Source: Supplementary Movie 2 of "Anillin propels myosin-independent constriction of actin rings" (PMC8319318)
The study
The authors mix purified proteins in a flow channel, with no cells, to test what human anillin, a non-motor protein that crosslinks actin and is enriched in the cytokinetic ring, does to actin filaments. Filaments are made from rabbit muscle actin; no myosin is added.

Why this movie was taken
It is part of the basic two-filament assay. Phalloidin-stabilised actin filaments, sparsely labelled with rhodamine and so dim, are fixed to the coverslip through biotin and antibody. Brightly rhodamine-labelled, stabilised filaments are then added in solution with 12 nM anillin-GFP and can land on the fixed ones. Imaging is by TIRF microscopy. There is one grey panel, which appears to show only the actin (rhodamine) signal, so anillin itself is probably not visible; the caption does not state the channel. The printed clock runs from 00:00 to 03:04, apparently minutes:seconds. Scale bar 1 µm.

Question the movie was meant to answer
When a bright mobile filament and a dim immobilised filament are in contact in the presence of anillin, does their relative position change over time, and if so how?

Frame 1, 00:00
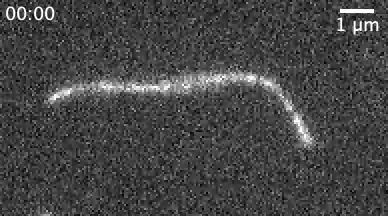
The system is a minimal piece of the cytokinetic ring: stabilised actin filaments and anillin, with no myosin. Actin filaments are polar, semiflexible polymers, and anillin can bind two of them at once and hold them side by side. In this assay a dim filament is anchored to the glass, and a bright one from solution may land on it and stay free to move except where anillin bridges the two. Phalloidin suppresses filament growth and shrinkage, so a change in overlap should mainly report sliding, bending, landing or detachment. Without a motor or ATP-driven myosin strokes, any directed sliding would need another source, such as the binding energy gained as more anillin fits into a longer overlap; thermal motion alone should wander both ways.

At time zero, actin forms one continuous, gently curved track about 8 to 9 µm long, bending sharply near one end. Its signal is patchy, as expected for sparse labelling, but no stretch stands far above the rest as a brightly labelled partner should, so this is most simply the dim, anchored filament alone, before any mobile one has arrived. The middle stretch looks broader and more diffuse than the ends, probably because it is loosely held and fluctuates during the exposure. A single frame cannot show movement.

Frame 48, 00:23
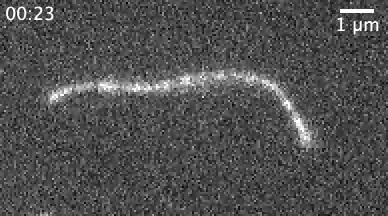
Over these 23 seconds the filament keeps its place, as an anchored filament should. Both its tips stay within about 0.1 µm of where they began, and its length and sharp bend persist. Its middle stretch is what moves: it sags toward the inside of the bend by up to about 0.2 µm, straightens again by 00:19 and wavers on through 00:23, with no lasting trend. That back-and-forth fits thermal bending of a semiflexible filament in solution, and it supports the earlier idea that the middle is only loosely held.

The bend and the inner part of the bent arm hardly move at all, so antibody attachments, or direct sticking to the glass, probably hold them; actin signal alone cannot separate these. Only the last half-micrometre of the arm wavers slightly, as a short free end would. The slack near the opposite end stays bowed outward almost throughout. I see no second filament and so no overlap whose length could change: so far the movie reports the anchored filament's own thermal motion.

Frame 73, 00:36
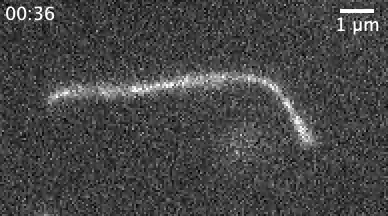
The anchored filament holds its position for another 13 seconds. Both tips stay within about 0.1 µm of where they were and the bent arm keeps its angle. The stretch between them keeps wavering by a fraction of a micrometre without drifting, as expected for thermal bending between restrained ends.

What is new is beside the filament. A faint haze appears just beyond the bent arm's tip at 00:34, spreads beneath the arm within half a second, and from 00:35 to 00:36 lies inside the bend as a patch about 1 µm wide. It is probably a labelled filament diffusing through solution close enough to the glass to be weakly excited, and blurred by its own motion. Because haze is present near the arm in successive views about half a second apart, it is probably the same object wandering around the tip rather than two. It has not touched or joined the anchored filament, so this shows that actin is free in solution and near enough to be captured, not yet that anillin has captured it.

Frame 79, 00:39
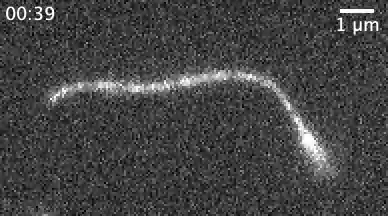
A short actin filament from solution has landed on the tip of the bent arm and stayed, the first capture in this movie. The haze inside the bend drifts toward the tip at 00:37, meets it within the same second, and remains there through 00:39. Only about the last 0.4 µm of the arm is now much brighter, as expected where two filaments lie side by side, while a blurred tail reaches about 1 µm beyond the old tip. That tail changes direction between frames, so it is probably a free end swinging in solution, held only where it overlaps the arm. Anillin bridges are the likely glue, though anillin is not visible here.

The long track is therefore the anchored filament, held at scattered points, and the newcomer, roughly 1.5 µm long, the mobile one. About a quarter to a third of its length is in contact, so most of its possible binding sites for bridges are still unused. The short overlap gives a real starting point for sliding, but two seconds of contact with a wobbling end shows no clear direction yet.

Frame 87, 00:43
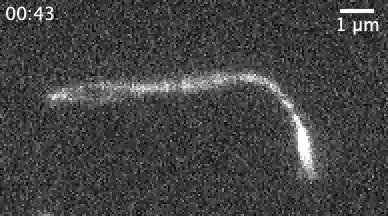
The newcomer settles along the end of the bent arm, probably as more anillin bridges form between them. At 00:39 its loose end splays from the arm's tip in a blurred fork; by 00:41 it runs nearly in line with the arm, spreads slightly again at 00:42, and at 00:43 the two form one compact, bright bundle about 1.5–1.7 µm long. The reversal suggests that thermal motion keeps swinging the newcomer's overhanging tail, which is still about 1 µm long. The bundle's inner edge lies roughly 0.1 µm nearer the bend than just after capture and the tail's tip has drawn in by a similar amount, a first hint of sliding, though the interval is short and the tail is blurred.

The tail swings by roughly 0.5 µm between 00:42 and 00:43, carrying the last half-micrometre of the arm with it over a smaller distance, while the rest of the arm back to the bend does not move. The anchored filament is therefore held to within about 0.7 µm of its tip, and only its end is free. Near the track's opposite end, actin appears as two faint strands at 00:43, either a second filament or one filament that moved during the exposure.

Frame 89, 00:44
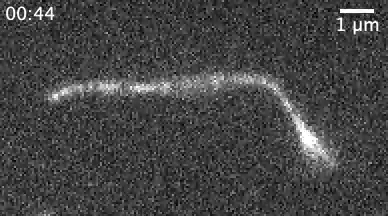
The newcomer is still held to the arm only along a short contact. Within about a second the compact bundle of 00:43 fans open beyond the arm's tip, then at 00:44 narrows to a bright core with a fainter tail and haze beyond it. The core, where the filaments overlap by about half a micrometre, keeps its place along the arm, so anillin bridges probably hold the filaments there while the newcomer's overhanging tail, about 1 µm long, swings thermally. The tail's tip has swung outward by about 0.6–0.7 µm, but the distance from the bend to the tip, followed along the arm, is about the same. This is pivoting, not sliding, although one second is too short to reveal slow sliding, and the shorter bright stretch need not mean less overlap, since a moving or lifted tail looks dimmer.

Near the track's opposite end, the two faint strands have become a single line, so they were more likely one fluctuating filament blurred during exposure than a second filament.

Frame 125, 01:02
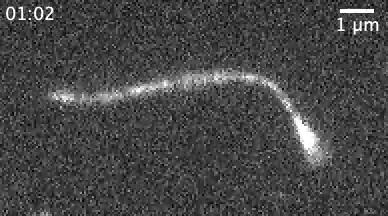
The newcomer slides along the arm toward the bend during these 18 seconds, deepening its overlap. The bundle's inner edge advances by about 0.2 µm and the newcomer's outer tip retreats by about the same amount, so the filament moves as a unit, at roughly 13 nm/s, and its length stays near 1.4–1.5 µm. Overlap grows from about 0.5 to 0.7 µm. The anchored filament's own patchy label keeps its place, so it is the newcomer that moves. With no motor present, the direction fits the idea that each added stretch of overlap gains binding sites for anillin bridges, though anillin itself is not seen.

The overhanging tail still swings and spreads: it lies in line with the arm at 00:53, fans sideways at 00:56, closes again by 00:59 and ends with a blurred tip at 01:02. The contact survives all these thermal tugs, about 25 seconds after capture.

At the opposite end, the track's tip stays put while the stretch beside it sways, popping inward for half a second at a time and reversing its curve at 01:02. This supports an anchor near that tip with loosely held actin next to it.

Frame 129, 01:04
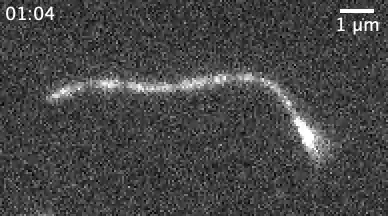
The slack actin near the track's far end, away from the newcomer, flips from bowing toward the inside of the bend to bowing outward, shifting by about 0.4 µm in under two seconds. It blurs midway through the switch, as expected when a filament moves faster than the exposure, then holds its new shape into 01:04. The track's end tip stays within roughly 0.1 µm while the actin beside it rotates, so that attachment probably acts as a hinge. The bend also stays put, suggesting a second restraint there. A filament slightly longer than the distance between its attachments can bow either way, and thermal kicks are enough to switch it; no anillin-driven force is needed.

The newcomer remains bundled with the end of the arm, overlapping it by about 0.7 µm, and its overhanging tail narrows and fans out again. Two seconds is too short to resolve further sliding: at the pace of the preceding interval the newcomer would advance only about 0.03 µm, less than the blur of its ends.

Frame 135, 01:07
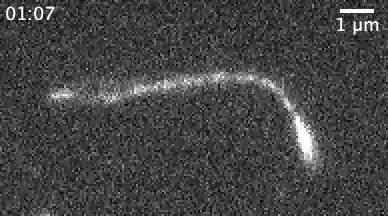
The slack actin near the track's far end goes back from bowing outward to bowing inward, undoing the switch I described at 01:04. It does so in steps: it first dips inward at 01:05, blurs, returns to a flatter, slightly outward shape by 01:06, then at 01:07 sits about 0.4 µm inward of its 01:04 position, with a haze on its outward side as if still moving during the exposure. The end tip shifts by only about 0.1 µm or less, so it still acts as a hinge. Such quick reversals favour thermal bending of a slightly slack filament over any steady anillin-driven pull.

The newcomer stays bundled with the end of the arm. Its overhanging tail fans, closes, fans again and closes into a slim bundle at 01:07, while the tip pivots inward by roughly 0.3 µm. The bundle's inner edge remains within about 0.1 µm of its place along the arm over these three seconds, so the bridges, probably anillin, hold the contact while the tail swings; sliding at the earlier pace would be too small to see here.

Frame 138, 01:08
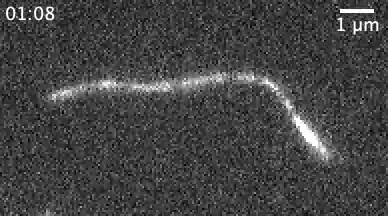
The newcomer's overhang swings outward without losing its hold on the arm. Within about a second the tip moves by roughly 0.5 µm, most of it in one quick step, while the bundle's inner edge stays within about 0.1 µm of its place along the arm. The free end splays briefly, then closes into a slim taper. The flexing is concentrated near the end of the anchored filament, within its last half-micrometre or so: the arm between there and the bend stays still to within a few hundredths of a micrometre, so the arm is firmly held almost up to the overlap. Anillin bridges, if they are the glue, therefore keep the filaments together through a large thermal swing.

The slack actin near the far end flips outward again by about 0.35 µm, passing through a blurred, straighter shape, so the filament revisits the outward bow it held at 01:04. The track about 3 µm from that end barely shifts, so another attachment may lie near there and confine the slack.

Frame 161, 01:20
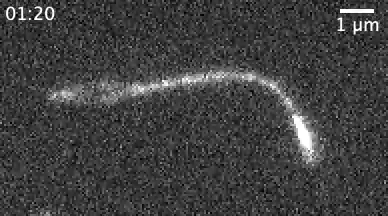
The newcomer keeps sliding toward the bend and, about 43 seconds after capture, overlaps the arm by nearly 0.9 µm, up from 0.7 µm at 01:08. Its inner edge has advanced by almost 0.2 µm and its outer tip has drawn in by about 0.1 µm, so the overhang beyond the arm is down to roughly 0.6 µm. The advance comes on top of fast thermal swings: the overhang moves inward by 01:14, back outward by 01:16 and inward again by 01:20, carrying its tip through roughly 0.4 µm each time. Those swings reverse, whereas the displacement along the arm accumulates in one direction, as expected if each added stretch of overlap lets more anillin bridges bind.

The slack actin near the far end appears as two faint strands at 01:20. They rejoin at both ends of the slack stretch and roughly match its inward and outward shapes, so one filament probably flipped during the exposure, supporting the 00:44 reading over a second filament.

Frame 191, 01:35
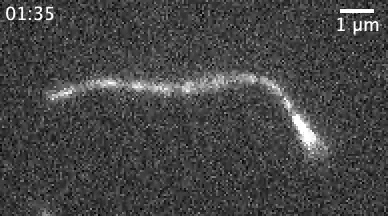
The slack actin now switches between its two thermal shapes more often, and its bending extends into the middle of the track. Before capture it lay outward almost all the time, and until about 01:20 inward bows were brief; since about 01:22 it has spent roughly as long inward as outward, flipping every second or so, and it is outward again at 01:35. A longer slack stretch would do this, perhaps because an attachment nearby has loosened, but that is a guess. In the clearest outward states the middle sags inward by about 0.2 µm, giving a shallow S. Length is probably being shared between the two bows, so the point about 2.6–3 µm from the end, which hardly moves while the filament tilts through it, could be either an attachment or simply the node of this bending mode. The end tip remains a hinge.

The newcomer, almost a minute after capture, slows. Its overlap reaches about 0.97 µm by 01:28 and then stays there to 01:35, with an overhang of about 0.5 µm that still swings. A pause this long fits crosslinks that resist sliding, but stalling thermal motion cannot be excluded.

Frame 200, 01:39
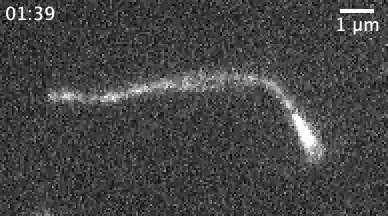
The slack actin near the far end makes another thermal switch, from bowing outward to bowing inward, and the middle of the track bends the opposite way with it. The switch is hesitant: the end stretch straightens at 01:37, regains its outward shape, jumps inward at 01:38, straightens once more, and by 01:39 lies about 0.4–0.5 µm further inward than at 01:35. The mid-track sag has meanwhile risen outward by about 0.1–0.2 µm, reversing the shallow S. Actin about 3 µm from the end stays within roughly 0.1 µm while tilting, and the end tip stays hinged. This reversal supports a bending mode that shares slack between two bows, though an attachment acting as a pivot would look the same.

The newcomer, about a minute after capture, remains bundled with the arm and is still paused. Its overlap stays near 1 µm and its overhang near 0.5 µm, the same as at 01:28, while the free end closes and fans again. The contact therefore holds without slipping back, so the overlap gained so far is kept.

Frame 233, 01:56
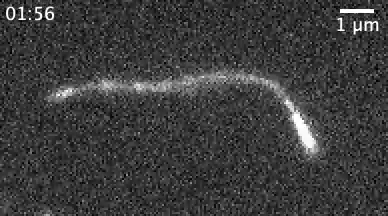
The newcomer resumes its slide toward the bend. Its overlap grows from about 1.0 µm at 01:39 to 1.1 µm at 01:56 and its overhang shrinks from about 0.5 to 0.4 µm; both ends move the same way, most of it after about 01:48, when the pace is again near 10 nm/s. Its length stays near 1.5 µm. Motion after a pause, in the same direction as before, argues against a random walk and for a persistent pull toward more overlap, with anillin bridging as the likely source. The free end still opens from time to time, at 01:45, 01:50 and again near 01:53, but the fans are smaller than in the first half-minute after capture, as expected for a shorter overhang.

The slack actin near the far end keeps flipping rather than settling: it bows outward at 01:43, inward for most views between 01:44 and 01:53, and outward again at 01:53 and 01:56, with swings of up to about 0.4 µm. The end tip barely moves. The returns to the outward bow fit thermal switching with slack shared along the filament.

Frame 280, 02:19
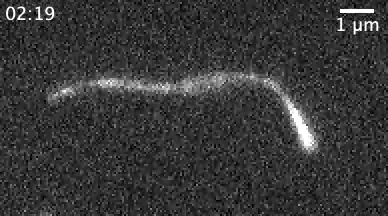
The newcomer continues to slide toward the bend and then pauses. Its overlap grows from about 1.1 µm at 01:56 to 1.26 µm by about 02:07, after which both its ends stay within a few hundredths of a micrometre until 02:19. The overhang beyond the arm's tip is now only about 0.25 µm. Its free end has quietened along with this: sideways spread and swinging are clearly smaller than a minute ago, and in most views the pair forms one closed taper. A shorter overhang explains the quieting without needing anything more; added anillin bridges stiffening the pair would act in the same direction.

The slack actin near the far end is mostly bowed inward from 01:57 to 02:14 but breaks outward briefly at 02:00 and 02:07. It then holds the inward bow for about three seconds from 02:11, its longest stay so far, turns outward at 02:15, and makes a deeper shallow S with a mid-track sag by 02:19. Its end tip stays hinged, so thermal switching continues while the bundle itself has become quieter.

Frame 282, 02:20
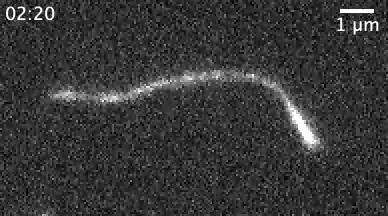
The slack actin near the far end flips from its outward bow to an inward one within about a second, moving by roughly 0.4–0.5 µm. It passes through a blurred, straighter shape, and the middle of the track rises outward by about 0.2 µm as the end stretch drops, so the shallow S reverses. Actin about 3 µm from the end tilts but shifts by little more than 0.1 µm, again fitting either a bending node or a pivot-like attachment, and the end tip stays within about 0.1 µm. The deeper S of 02:19 was therefore another passing thermal state, not a steady build-up of bending by anillin.

The newcomer and the end of the arm stay closed as one taper about 1.5 µm long, with a slightly blurred tip, so their contact rides out this switch. The newcomer remains in the pause that began at about 02:07: its overlap stays near 1.26 µm, and small shifts of the tip between views are thermal.

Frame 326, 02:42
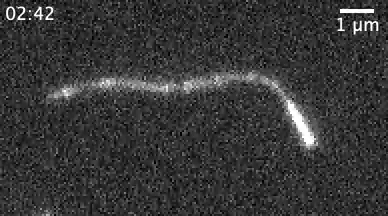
The newcomer slides again after its pause, and now lies along the arm for nearly its whole length. Between 02:20 and 02:42 its inner edge moves about 0.1 µm nearer the bend and its outer tip draws in by about 0.1 µm, both since about 02:26, at roughly 4–6 nm/s. Overlap is now about 1.35 µm of a 1.5 µm filament, leaving an overhang of only some 0.15 µm, so the pair looks like a straight, evenly bright rod with no open fan. The advance is slower than just after capture, when the overlap was short. That would be expected if the pull from anillin binding stays roughly constant while the friction of the bridges rises as more of them link the filaments, but this movie cannot show either quantity.

The slack actin near the far end keeps flipping, inward for most of 02:21–02:29, outward at 02:35 and 02:39, and outward again at 02:42, about 0.5 µm from its 02:20 position, as the mid-track sags about 0.2 µm. Thermal switching therefore continues beside a quieter bundle.

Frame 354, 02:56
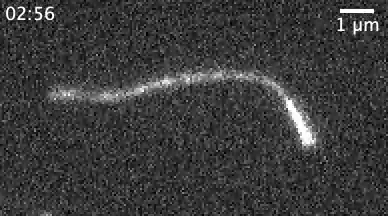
The newcomer still creeps toward the bend about 2 minutes 20 seconds after capture. Its inner edge advances by some 0.07 µm and its outer tip retreats by about 0.05 µm over these 14 seconds, so overlap reaches about 1.4 µm and the overhang shrinks to roughly 0.1 µm. This is small enough to be hidden in any pair of views by the changing taper and blunt tip, but it continues the earlier direction and both ends agree. The pair stays closed throughout, fitting a contact that anillin bridges probably hold along almost the whole newcomer.

The slack actin near the far end goes inward at 02:44–02:45, outward at 02:47, inward at 02:49, outward at 02:50–02:52, and inward again from 02:53 to 02:56, about 0.4 µm from its 02:42 position. Mid-track actin rises about 0.2 µm, reversing the S. The end tip hardly moves, so thermal bending continues between the same restraints.

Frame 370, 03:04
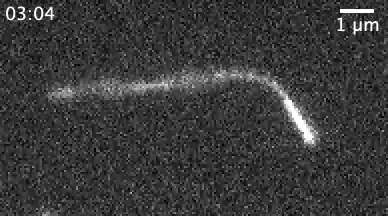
The newcomer finishes the movie almost fully aligned with the end of the arm, almost two and a half minutes after capture. In these last 8 seconds it advances by only a few hundredths of a micrometre. Its overlap is now about 1.45 µm of a filament about 1.5 µm long, and its outer tip lies within about 0.1 µm of the arm's own tip.

Across the whole movie, a filament that began with about 0.4 µm of overlap and a tail of more than 1 µm beyond the arm has slid about 1 µm along it. Both its ends moved toward the bend together while its length and the anchored filament stayed constant, so folding back of the tail cannot explain it. The pace fell from about 15 nm/s at first to about 4 nm/s near the end, with pauses. Anillin binding more sites as overlap grows could pull the newcomer inward, and that pull should fade once overlap is complete; the movie ends just as this point is reached.

The slack actin bows outward at 02:59, flips inward and out again by 03:01, goes inward at 03:02–03:03 and is flatter at 03:04, so thermal bending continues.

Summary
Anillin can bridge two actin filaments without a motor. Sites along their overlap offer binding energy, so lengthening the overlap can be favoured, while thermal motion bends every unattached stretch. Until 00:36 a long, dim filament fluctuated alone between scattered attachments. A shorter, brighter filament, about 1.5 µm long, landed on the end of its bent arm at 00:37. It overlapped the arm by only about 0.4 µm, and the rest overhung the tip, swinging and fanning.

The newcomer then slid along the arm toward the bend. Overlap was about 0.5 µm at 00:44, 0.7 at 01:08, 0.9 at 01:20, 1.1 at 01:56, 1.26 at 02:19 and 1.46 at 03:04. The overhang shrank from about 1.1 to below 0.1 µm, while the newcomer's length and the dim filament's own label pattern stayed put. The slide slowed as overlap grew and paused at about 01:28–01:45 and 02:07–02:25, but the newcomer was still creeping inward near the end. The dim filament's slack flipped back and forth throughout, more often after about 01:22.

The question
Yes: the bright filament moves along the dim one toward greater overlap, by about 1 µm in 145 seconds, until nearly its full length is in contact. The best evidence is that both its ends shift toward the bend together while the anchored arm stays still, which tail folding or swinging cannot produce. The pace averages about 7 nm/s, from about 15 nm/s in the first 20 seconds to about 4 nm/s in the last 40. The movie answers clearly on direction for this pair and fairly well on kinetics, but not on cause, because anillin is not visible and this movie has no anillin-free comparison. The study's companion movies help: filaments without anillin cross without bundling, short filaments lying wholly on longer ones in anillin wander back and forth, and two free filaments in anillin also lengthen their overlap. In separate work, anillin favoured overlaps and slid actin along microtubules until the overlap was maximal [PMC12402178].

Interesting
The slide slows as overlap grows, and squared overlap rises almost linearly with time. That is what a roughly constant pull against friction proportional to overlap would give. I am sure of the slowing and unsure of the law: an exponential approach to full overlap fits as well, and the pauses fit neither. Tracking many pairs with anillin-GFP counted in the overlap would separate these. Whether sliding stops at full alignment cannot be said, because the movie ends as it is reached; a longer recording would show whether the newcomer then merely wanders.

The fanning end quietens gradually as the overhang shortens. Losing the overhang is probably enough to explain this, but anillin might also stiffen the bundle. Measuring tip fluctuations against anillin-GFP signal at fixed overhang would test stiffening.

The dim filament's slack repeatedly switches between inward and outward bows near its hinged end, with mid-track actin bending oppositely. Thermal bending between sparse attachments is likely. It was almost always outward before capture and about equally often inward later, perhaps because an attachment loosened; that is a guess. Whether the still point is an anchor or a bending node is open. Faster imaging and varied antibody density would help.

